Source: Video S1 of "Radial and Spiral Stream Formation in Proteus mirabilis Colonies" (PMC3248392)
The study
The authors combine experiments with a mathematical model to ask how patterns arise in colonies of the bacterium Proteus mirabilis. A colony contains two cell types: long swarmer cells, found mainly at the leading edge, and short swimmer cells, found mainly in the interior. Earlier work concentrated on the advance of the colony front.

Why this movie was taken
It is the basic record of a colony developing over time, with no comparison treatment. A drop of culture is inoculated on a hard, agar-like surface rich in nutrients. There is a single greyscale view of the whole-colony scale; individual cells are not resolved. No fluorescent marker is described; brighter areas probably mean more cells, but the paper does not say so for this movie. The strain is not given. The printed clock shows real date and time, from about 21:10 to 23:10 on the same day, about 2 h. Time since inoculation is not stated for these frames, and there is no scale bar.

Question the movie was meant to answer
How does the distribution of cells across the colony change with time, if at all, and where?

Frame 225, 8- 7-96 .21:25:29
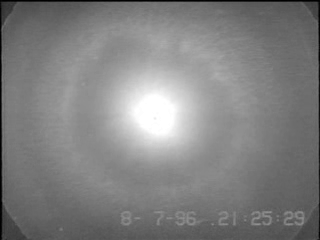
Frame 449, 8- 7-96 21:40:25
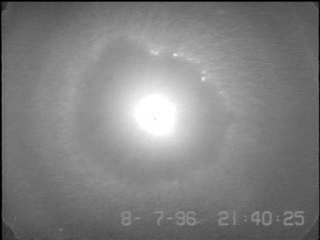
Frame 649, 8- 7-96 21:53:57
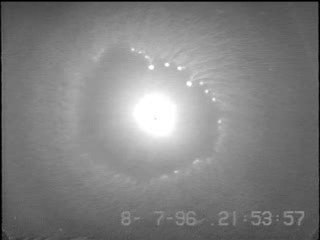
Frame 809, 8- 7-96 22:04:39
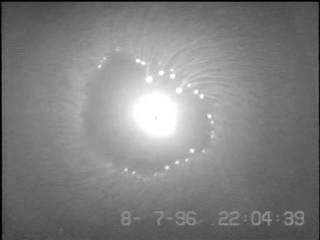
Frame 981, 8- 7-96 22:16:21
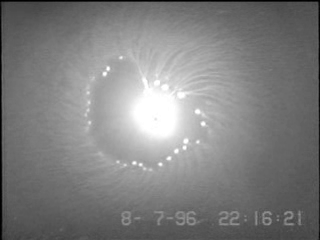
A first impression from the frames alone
Interior cells collect into inward-moving streams and aggregates while the front advances outward. Seen: a diffuse ring breaks into spots that travel to the core over about 1.5 h, while the margin keeps moving outward until it leaves the view near 22:00. Patches move and fuse within minutes, too fast and too directed for division alone. Inference: the interior, presumably swimmers, runs its own chemotactic programme, probably with a self-made attractant, largely independent of the swarming front. The background describes earlier work as centred on front advance, so a long-range inward return of cells is the main unexplained behaviour here.

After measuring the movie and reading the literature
Proteus colony interior streams inward as edge spreads
In one Proteus colony, while the edge kept spreading outward, a faint inner ring broke into bright clumps that moved toward the centre along counterclockwise-turning paths, which is the main result the source paper already reports from this same movie.

The tests that would settle the cause could not be run: there are no mutants, beads, single cells or second movie. What follows is one colony.

The description holds. A faint ring at about 81 px radius tightens and breaks into bright clumps, first in the north and north-east at about 21-32 minutes and last in the west and south-west at about 55-72 minutes. All 53 of 53 tracks that begin inside 100 px move inward, at a median of 0.83 px/min. Forty-four turn counterclockwise, nine hardly turn, and none turns clockwise; moving the assumed centre leaves that unchanged in kind. All 23 fixed-point tracks stay still, so this is not drift or zoom. Meanwhile the colony edge moves outward at 0.43-0.54 px/min in the three corners where it can be measured. In the one corner with a long record its speed stays at about 0.5 as the interior breaks up.

Three results narrow the claim. One large north-western clump fused, stopped and then grew in place, while seven neighbouring tracks kept moving. No inward displacement could be resolved in the outer stream zone in any of nine windows, though an added moving test pattern of moderate strength was recovered; the inward return is therefore shown for the ring and clumps, not for the whole outer zone. And the edge leaves the view before the streaming ends.

The best explanation is that swimmers move toward an attractant they make themselves. The movie shows neither cell type nor attractant. The source paper adds amino-acid assays, a stated reversal of handedness on inverted plates, and a model, but says the attractant is assumed. Uniform flow is disfavoured by the halted clump unless it is anchored; flow driven by the cells themselves is not excluded.

The finding is not new. The title, abstract, Results and Figure 1 of the source report inward streaming, counterclockwise spirals, merging, freezing and steady front expansion, citing this movie; Figures 2, 4, 6 and 7 draw or simulate it. Supplementary Figure S1 could not be opened. The reader's 'unexplained behaviour' is the paper's subject.

One weak lead remains: a faint band moving outward at 0.25 px/min. It beats inward slopes in 15 of 15 sectors and shuffled time in 14 of 15, but it keeps about half the front's radius, as a reflection might, and Figure 1A may show it. Real, ordinary for this paper, scored low.

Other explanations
1. Fluid flow or contraction in the slime layer carrying cells inward. For: directed, similar speeds; one handedness; P. mirabilis swimmers can drive flow and carry beads inward in conduits (PMC6470179). Against: after its stop the NW clump moves -0.05 px/min while 7 of 7 neighbouring tracks measurable in that window go on at 0.66-0.94 px/min (those starting at 112-183 degrees), so a uniform flow fails unless that clump is anchored. Not tested with beads; self-driven local flow remains open. About 0.18.
2. Chemotaxis to a gradient not made by these cells (nutrient, oxygen, core product). For: overall movement is toward the core. Against: neighbouring clumps fuse sideways, which a purely central gradient does not predict. About 0.09 alone; could act together with the best explanation.
3. Local growth or a moving zone of differentiation. For: the pinned clump grows in place; no displacement was resolved in the outer zone. Against: continuous tracks of discrete spots over 25-30 px (35 of 53 travel over 15 px) and fusion. About 0.03.
4. Imaging artefact. Against: 23 of 23 fixed-point tracks immobile, and simultaneous outward and inward motion. Under 0.01.

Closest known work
Nearest: PMC3248392, the source (opened): same movie, phenomenon and proposed cause. Left over are only numbers (speeds, handedness counts, order of break-up) and the faint outward band.
PMC6470179 (opened, passages): swimmer-driven flow in two motile rings at the edge of sessile P. mirabilis colonies, and inward bead transport in conduits; different zone, scale and growth state; no interior aggregation in the passages read.
PMC3789734 (opened, passages): simulated E. coli chemotaxis to nutrient and secreted attractant gives rings of moving, merging spots; a model of another species.
PMC12368150 (opened, passages): Myxococcus xanthus migrates inward in streams on starvation; gliding, and streams not essential for aggregates.
PMC9478170 (opened, passages): review of P. mirabilis on surfaces; swarming and consolidation only in passages returned.
PMC6682164 (not opened, abstract only): self-recognition in swarms.

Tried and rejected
Outer-zone flow from texture: zero shift with fixed pattern left in, and no coherent shift in 9 of 9 windows with it removed; the injected control worked for moderate texture. This counts against visible inward drift of the outer texture, not against flow along even lanes. Brightness loss as depletion: rejected, global dimming. Break-up time against starting ring radius: Spearman 0.53, not used because the ring detector is wrong near the printed clock and neighbouring sectors are not independent. 'Fusion stops a clump': not general, since two western clumps fused around frames 1501-1600 and went on to the core. The first brightness window for the NW clump was misplaced and redone. The front circle fit is unreliable after 10 min. Early handedness count of 47 to 1 included fixed specks and was corrected.

